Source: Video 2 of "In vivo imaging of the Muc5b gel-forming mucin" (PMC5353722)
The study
The authors use a knock-in reporter mouse in which the gel-forming mucin Muc5b carries a monomeric enhanced GFP tag at its end, and test where and how Muc5b can be followed in tissues, in explants and in living animals.

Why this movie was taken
It is part of the live imaging of anaesthetised adult mice by probe-based confocal laser endomicroscopy (488 nm laser), in which a thin fibre probe is placed in a body cavity. Two panels: left, wild-type (+/+), the control for fluorescence that is not GFP; right, heterozygous Muc5b-GFP (ki/+). Green is the fluorescence collected by the probe; in ki/+ it can include the tagged Muc5b. The white outline marks the field of view. Scale bar 100 µm. No clock is printed and the frame interval is not given. The site is unsure: the main text gives Movie 2 as the cervical region, reached through the vagina, but the supplementary legend gives it as the nasal cavity.

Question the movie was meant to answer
What fluorescence does the probe record in each genotype, in what form, and does it differ between them?

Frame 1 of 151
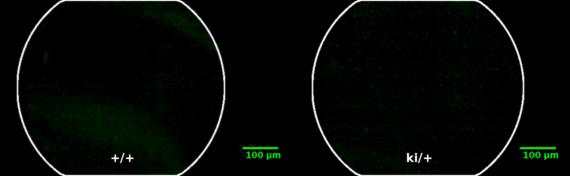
Mucosal secretory cells, in surface epithelium or glands, make Muc5b, a giant glycoprotein whose subunits link into long polymers. From other work, these cells pack it dehydrated into granules and release it by exocytosis; it then takes up water and becomes mucus gel (PMC3776272). In the mouse nasopharynx this mucus forms a cohesive blanket that cilia move along (PMC8959816); in the cervix it forms a barrier that changes with the reproductive cycle. The nose is the likelier site here, because the supplementary legend names it and a different movie of the set fits the legend's cervical description. The ki/+ mouse has one tagged allele, so its secretory cells should make both GFP-tagged and untagged Muc5b, and GFP could mark stores inside cells as well as secreted mucus. The wild-type mouse has no GFP, so any tissue signal there must come from other fluorophores, such as flavins or matrix collagen.

At the start, the ki/+ mucosa gives almost no signal: neither cell-sized spots nor mucus strands stand out from the noise. The wild-type tissue is, if anything, slightly brighter, with faint, diffuse bands that are probably autofluorescence. This does not show that Muc5b is absent in ki/+. The probe may not yet be touching the mucosa, or may face a patch without Muc5b-secreting cells, so a genotype difference cannot yet be judged.

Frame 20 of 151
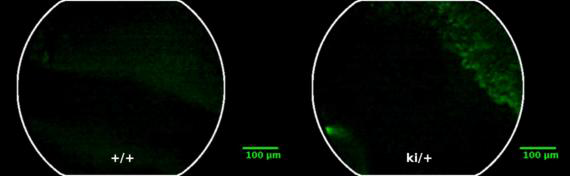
The ki/+ mucosa now shows a granular, fluorescent patch that could be Muc5b-GFP, packed in secretory cells or held in clumped mucus. From about frame 12 it enters at one edge of the field and spreads inward by frame 20, as a ragged-edged sheet of closely spaced bright grains. It most likely came into view as probe and tissue shifted; nothing here shows granules being released. Its grains fit mucin stores better than diffuse matrix fluorescence, but shed cells or debris with their own fluorescence remain possible.

The ki/+ tissue also has a background like the wild-type one: a faint, smooth band with a soft edge crosses the field at frames 12-17 and slides away. It carries no grains, so it is probably autofluorescent tissue without Muc5b-GFP.

The brightest ki/+ object is probably not mucin. A straight, sharp-edged rod, roughly 20 µm wide with a break or joint, appears by frame 5, tilts, and drops out abruptly at frame 18 except for a short stub. This suits a hair shaft better than a soft mucus strand; hairs autofluoresce under the same kind of probe in wild-type and Muc5b-GFP mice (PMC5371386).

The wild-type tissue keeps only faint, smooth bands that shift position. The genotypes now differ in texture as well as brightness, though one patch is thin evidence.

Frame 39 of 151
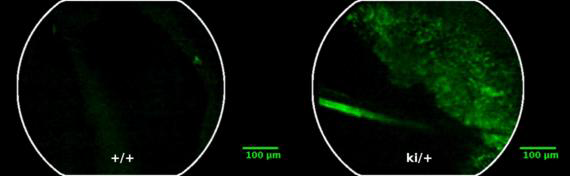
The ki/+ mucosa presents more of its granular sheet, now a broad area of fluorescence that fits a field of cells or mucus clumps rich in Muc5b-GFP. Its scalloped border moves inward without breaking up, with the largest gain between frames 29 and 33, so tissue or an attached mucus mat is probably sliding into view or pressing against the probe. Spreading secretion should instead smooth and blur the grains. Those grains are roughly 7-10 µm across, too large for single mucin granules; each could be a loaded cell or a small clump. A brighter cluster within the sheet by frames 36-39 could be denser mucin or simply closer contact.

The rod returns from frame 26, still straight and fading along its length as if leaving the focal plane. It barely shifts as the sheet advances, so it seems a separate object, which supports the hair reading.

Wild-type tissue shows swinging faint bands, probably folds, plus one small bright spot at frame 39: isolated spots can arise without GFP, but no comparable sheet appears.

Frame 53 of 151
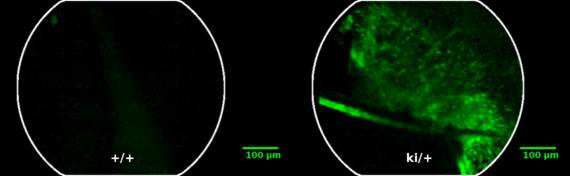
The ki/+ mucosa, or a mucus mat on it, slides and deforms under the probe, still carrying its probable Muc5b-GFP signal. By frames 44-46 its lobed edge has almost closed the gap to the rod. Some grains then give way to curved streaks, clearest at frames 46-51, which fits a soft, folding or sheared material better than a rigid row of cells. A smaller patch beyond the rod shows bright rims around dark spaces roughly 15-25 µm wide. These could be mucus strands, or tissue around gland openings or unlabelled cells; its brightening at frame 53 may only be closer contact.

A dark strip continues the rod's line between the two patches. The rod therefore probably does not end where it fades, as I suggested; it seems to extend on, shading or holding apart the material, as a hair against the probe would.

The wild-type spot travels inward with a faint band, then both leave by frame 46, so it probably belongs to moving autofluorescent tissue. Still no comparable sheet appears, strengthening the genotype difference.

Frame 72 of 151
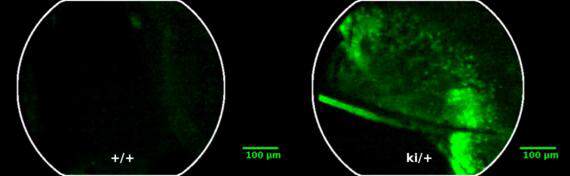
The ki/+ mucosa now carries its strongest probable Muc5b-GFP signal in one compact band, about 75 µm wide and over 200 µm long, running under the rod. The band brightens and narrows mainly by frame 59, then nearly holds still. A second bright cluster gathers more gradually near the opposite field edge, from about frame 53 to 72. Meanwhile the middle of the sheet dims by roughly a sixth, leaving scattered grains on a smoother haze. Loss there alongside gain elsewhere fits mucus gathering into thick strands, or mucosa folding against the probe, better than a burst of secretion. The field as a whole still brightens slightly while the rod does not, so closer contact probably adds to the gain. Local release cannot be excluded, but no grain is seen emptying. Beyond the rod, the dark spaces mostly disappear by about frame 66 as the band fills in, so stable gland openings now seem less likely, though signal saturation could hide them.

The rod's dark extension cuts cleanly across the band, with the band lined up on both sides, and a dark strip also runs beside the rod where the sheet now reaches it. The hair therefore probably lies between probe and mucosa, shading the signal rather than dividing the tissue.

Wild-type bands swing while staying faint, and a spot about 25 µm across appears by frame 67: tissue moves past the probe without comparable fluorescence.

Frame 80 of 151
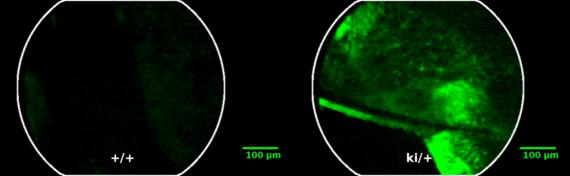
The ki/+ mucosa, or a mucus mat on it, is still being sheared, and its probable Muc5b-GFP is redistributed rather than clearly released. Beyond the rod, the band widens gradually and its border moves roughly 50-60 µm into the dark gap. There it resolves into a saturated margin and a dimmer, grainy flank, so the thick band probably contains packed grains rather than uniform gel. On the near side, the band moves only about 25 µm and spreads into a rounded patch. Its bright area grows by about a third while its average brightness holds and only its peak softens. A fixed store of mucin swelling with water should dim as it spreads, so a changing fold or closer contact fits better; no grain is seen emptying.

The two halves no longer line up well, so the rod may be pinning or indenting soft material, not merely shading it as I proposed. The dark strip beside the rod persists, which suggests a groove or shadow along a hair rather than just its continuation.

Wild-type tissue keeps its spot, now dimmer and close to the field edge, and faint, shifting bands, so the genotype contrast holds.

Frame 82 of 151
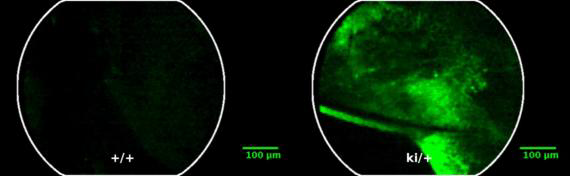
The ki/+ mucosa, or a mucus mat on it, is still being dragged under the probe, and its probable Muc5b-GFP is carried along rather than visibly secreted. The near-side patch slides about 55-60 µm toward the rod's bright end, mostly between frames 80 and 81, while the band beyond the rod moves only about 15 µm. This reverses the earlier imbalance, so the two sides shear independently, which fits soft material pinned or indented by a hair. The rod tilts slightly with its dark strip following it, as a shadow or groove made by the rod would.

The patch's trailing flank now shows separate grains, in curved rows at frame 81 and a looser cluster at frame 82. They may be loaded cells on a fold or clumps in stretched mucus, though movement during scanning could bend the rows. The patch also softens, but thinning or defocus explains this as well as mucin swelling.

In wild-type, a faint band shifts and broadens without grains or comparable brightness, so movement alone does not create the ki/+ signal.

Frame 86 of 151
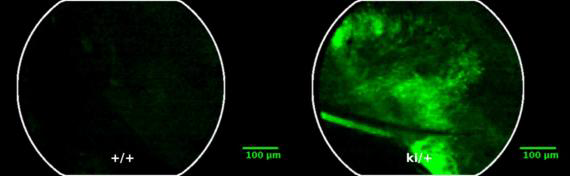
The ki/+ mucosa, or a mucus mat on it, keeps deforming slowly, and its probable Muc5b-GFP shows an ordered texture. The near-side patch drifts roughly 30 µm further toward the rod's bright end, and the band beyond the rod about 20 µm, so the two sides still shear unequally, though less than before. Between them and the field-edge cluster, grains line up in fine, curved, parallel rows at frames 83-85, then become less distinct by frame 86. Their persistence over several frames makes scanning distortion less likely; stretched mucus strands or creases in a cell-lined fold both fit.

Beyond the rod, the saturated band opens from frame 83 into bright, curved rims around dimmer, grainy areas. I was too quick to discount gland openings when the dark spaces vanished: saturation probably hid such detail, though looped strands remain possible. No grain visibly empties, and the field-edge cluster's brightening may be closer contact.

Wild-type tissue shows only faint bands and two dim spots, without comparable rows or rims.

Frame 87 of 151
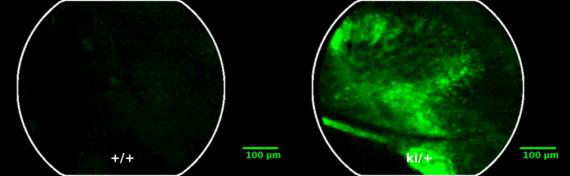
The ki/+ mucosa, or the mucus mat on it, takes another small pull under the probe, so its probable Muc5b-GFP again moves rather than being released. The near-side patch slides roughly 30-35 µm, mainly along the rod toward its bright end, and the band beyond follows by about 20-25 µm. The rod and its dark strip shift about 15-20 µm, mostly sideways, and patch and band share this sideways step. The hair may be pressed into the material and carried with it, though a probe shift would also move them together; only the extra slide along the rod clearly belongs to the material. The field-edge cluster hardly moves, however, so the material between is probably being stretched or folded. Fine curved rows are visible there again, which supports a texture of strands or creases that comes and goes with strain or focus.

The patch and its trailing grains look more compact, and the rims beyond the rod merge again, probably through contact and saturation. No grain empties. Wild-type tissue keeps only two dim spots and faint haze.

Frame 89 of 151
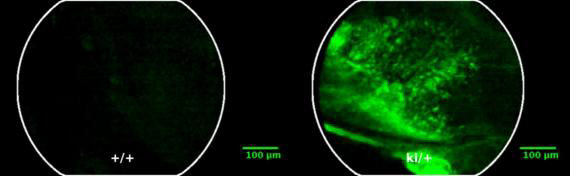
The ki/+ material separates into two textures, which suggests its probable Muc5b-GFP exists both as discrete packets and as a smoother mass. Between the near-side patch and the field-edge cluster, fine rows and haze at frame 87 give way by frame 89 to many separate grains, still roughly cell-sized, with dark gaps between them. This fits loaded secretory cells among unlabelled neighbours, though compact mucus clumps remain possible.

The patch slides about 60 µm toward the rod's bright end, almost all by frame 88, and the grains sharpen most as it slows. Movement may therefore have drawn grains into some of the rows I attributed to strands or creases. Better focus or contact explains their appearance more simply than new mucin.

Alongside the rod, the patch becomes a smooth, streaked band, perhaps mucus being pulled out or tissue out of focus. Beyond the rod, the band barely moves, so shear stays unequal. Wild-type tissue keeps two dim, nearly fixed spots and no grain field.

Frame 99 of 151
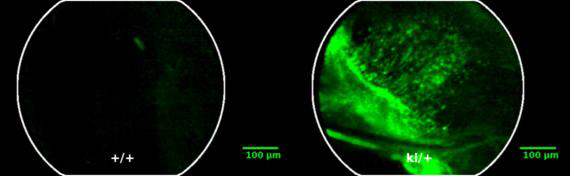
The ki/+ mucosa, or a mucus mat on it, is probably being pulled into a fold or rolled cord, which gathers its probable Muc5b-GFP along one line. Broken segments beside the near-side patch join by about frame 96, and by frame 99 a bright cord, roughly 15-20 µm wide, runs from the field-edge cluster along the patch. Its angular corner flattens as it forms, as a crease under tension would. The cluster and patch, which I treated as separate, may therefore belong to one sheet. Below the cord, the patch divides from about frame 95 into two bright limbs around a dim space.

Beside the cluster, grain-bearing material withdraws and leaves a dark gap, mostly by frame 97. Beyond the cord, grains between it and the farther field share a slanted axis, and they lengthen into streaks at frames 94-97 before shortening again by frame 99. Passing strain on mucus clumps fits this, weakening my preference for loaded cells, although tilted cells on a fold, or brief movement during scanning, could look similar. The cord brightens without grains visibly emptying, so packing or contact explains it better than secretion.

Wild-type tissue shows a faint shifting band. One of its two spots travels with that band and sharpens by frame 97 into a short autofluorescent rod, about 35 µm long. This is probably debris on the tissue and forms no grain field.

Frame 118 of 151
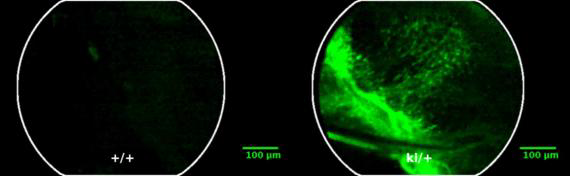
The ki/+ mucosa, or a mucus mat on it, keeps condensing along the cord, so its probable Muc5b-GFP is still being gathered rather than visibly secreted. The field-edge cluster hardly changes its outline, about 70-90 µm wide, but fills in: its brightest core nearly doubles in area by frame 118. The gap beside it, largely open already, darkens further as the last grains there thin out. Some were probably drawn into the mass or a fold; others may simply have left focus.

The cord extends by about frame 103 onto the two bright limbs below it, so it now appears to split around their dim space, about 20 µm wide. That space becomes fainter again by frame 118, and short streaks fan from the end. Because the limbs preceded the join, this is weak evidence for a strand fraying; a gland opening, joined creases or looped mucus could look similar. The cord also bends again by frame 115, so the tension I inferred from its straightening was not sustained. Farther grains keep their slanted alignment, as strained material would.

The wild-type rod swings outward by about 130 µm between frames 103 and 109, then back by about 200 µm by frame 118, together with the faint band, so it is attached to tissue rather than drifting free. Breathing or probe movement could drive this; again no grain field appears.

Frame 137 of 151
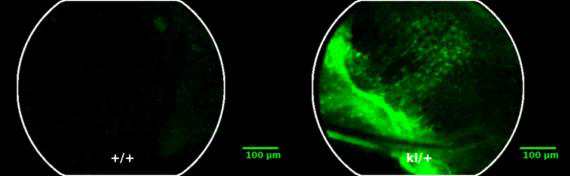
The ki/+ mucosa, or a mucus mat on it, has nearly come to rest, which gives the best chance so far to see secretion, yet its probable Muc5b-GFP stays in place. A bright grain beside the field-edge mass persists throughout at steady brightness, and the farther grains keep the same arrangement in their slanted rows, with no visible emptying or spreading halo. Slow or sparse release could still be missed, since the time covered is unknown.

The cord's inner border smooths gradually from frame 118 to 131 into an even curve, as a soft strand or fold would when settling under load. The split persists but its edges blur, and the sheet behind looks smoother, probably from merging strands or a small focus change. The alignment outlasts the strong pulling, so it may be held strain or a built-in tissue pattern.

Wild-type tissue is almost still until frame 133, then jumps about 200 µm by frame 137. Its rod and a fainter spot shift together, supporting attachment to tissue, and the newly exposed area still lacks a grain field.

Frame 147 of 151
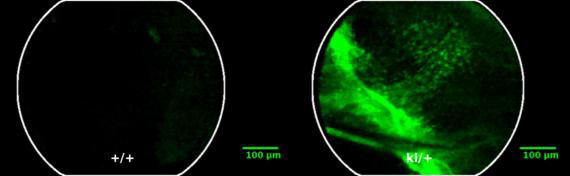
The ki/+ mucosa, or a mucus mat on it, stays almost still until frame 145, then gives one short pull that again moves its probable Muc5b-GFP. By frame 147 the lower part of the field-edge mass shifts about 15 µm inward from the edge, with little change in width, the cord straightens, and the link between them thins and dims. Tension on a soft, continuous strand or fold would do this, and it supports the idea that mass and cord belong together.

The bright grain that had persisted beside the mass dims by about a fifth in the same step and stands out less. This is not good evidence for a grain emptying: the grain remains visible, a dimmer neighbour shifts with it, and no halo spreads, so movement, covering or defocus is likelier than exocytosis. The farther grains keep their slanted rows, unaffected by this local strain.

Wild-type tissue swings its rod and fainter spot back and forth by roughly 45-70 µm, perhaps with breathing, still without a grain field or cord.

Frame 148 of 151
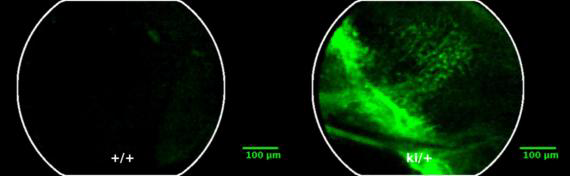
The ki/+ material keeps yielding to the pull, and the link between mass and cord, already thin, nearly parts. The bright core there narrows to a dim, frayed haze a few tens of µm long, leaving the cord with a blunt upper end, while the mass and the rest of the cord move little. Soft mucus necking under tension would do this, more readily than intact epithelium, but a fold tilting out of focus could look the same. Faint signal still bridges the gap, so a break is not shown.

A bright, separate grain becomes visible beside the mass. It lies about 50 µm from the grain that dimmed at frame 147, far more than its surroundings moved, so it is probably a different one newly uncovered. The earlier grain and its neighbour are still there, dim, shifted by about 10 µm: grains brighten and fade here as material slides, with no sign of emptying.

The farther grains sharpen together in their slanted rows, which suggests better focus or contact rather than new Muc5b-GFP. Wild-type tissue hardly changes and still shows only its short rod, a fainter spot and haze.

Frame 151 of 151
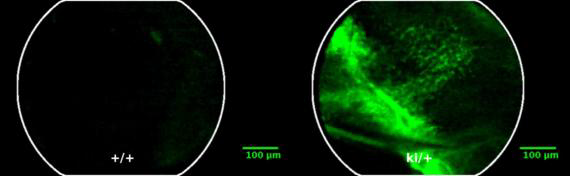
The ki/+ mucosa, or a mucus mat on it, ends the movie still joined up: the link between mass and cord thins but holds. By frames 150-151 fine strands, under about 10 µm wide, span the neck and meet the cord's tapered tip. This corrects my impression that the link was about to part. Drawn-out mucus would look like this, though a crease returning to focus could too.

The field-edge mass changes more, splitting from frame 149 along a narrow dark cleft about 50 µm long into a solid lobe and a frayed one. The bright grain beside it does not vanish: it merges into the finger of signal along the cleft and stays bright there, so it was displaced or joined to other material rather than emptied.

Wild-type tissue keeps only its short rod, a fainter spot and haze. Overall, ki/+ gives grains, strands and dense masses that wild-type lacks, consistent with Muc5b-GFP, but secretion is never clearly seen. With one field per genotype and uncertain probe contact, the contrast is strong but not quantitative.

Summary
Secretory cells make Muc5b, store it condensed in granules and release it to swell into mucus; this is known from other work. In ki/+ mice one allele adds GFP, so signal could mark stored or secreted Muc5b. The site is most likely the nose, as the supplementary legend says.

The ki/+ field began almost dark. Grainy material entered from about frame 12 and broadened by frame 39, probably as tissue or a mucus mat moved into contact with the probe. By frame 72 it included a dense band crossed by a probable hair, and a second cluster at the field edge. Unequal shear followed through frame 89. Material then gathered into a cord by frame 99, while a dark gap opened beside the field-edge cluster and grains beyond lay in slanted rows. After near rest around frames 118-145, a pull thinned the link between cord and field-edge mass, but strands still joined them at frame 151.

Wild-type tissue moved too, by up to about 200 µm, with only faint bands, small spots and, from frame 97, one of these spots seen sharply as a short rod. Signal in ki/+ was redistributed; secretion was never clearly seen.

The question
The movie answers partly. The probe records faint, mostly diffuse fluorescence in wild-type, with a few small objects (frames 1, 72, 118, 151), and in ki/+ much brighter grains, bands, strands and masses (frames 72, 87, 118, 151). The difference is clear in these two fields and, since wild-type tissue also moves, movement alone does not explain it. Muc5b-GFP is the likeliest main source.

It cannot by itself say whether the grains are cells or mucus clumps. The authors' legend calls them likely mucus cells, with mucus threads, and in the conjunctiva a Muc5b-GFP reporter seen by the same method gives spots read as goblet cells or clusters of them (PMC5371386). Frame 1, when ki/+ was nearly dark, shows how far signal depends on position or contact. The ki/+ rod is probably an autofluorescent hair, as seen in both genotypes in that other study. One field per genotype gives no reliable amount.

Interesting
Grains about 10 µm across share a slanted axis from about frame 91 to 151, and their arrangement holds at rest. They could be secretory cells in a patterned epithelium or clumps aligned by strain. Confidence in the alignment is high, in either cause low. Staining nuclei and membranes in the same region, then rinsing away mucus, would separate them.

The cord forms by frame 99, then the link at its upper end necks without parting at frames 147-151. This suggests cohesive mucus strands, with moderate confidence; mouse nasopharyngeal mucus is a cohesive blanket that can span a gap in the epithelium and sometimes be plucked off (PMC8959816), but a mucosal fold could look similar. Controlled stretching before and after a reducing agent that breaks mucin disulphide bonds, with a membrane dye to reveal folds, would test this.

Bright rims surround dimmer spaces beyond the rod (frames 53 and 83-86). They could be gland openings or looped strands; confidence is low because saturation hides detail. Lower-gain depth imaging, followed by sections of the same spot stained for Muc5b and epithelium, would help.

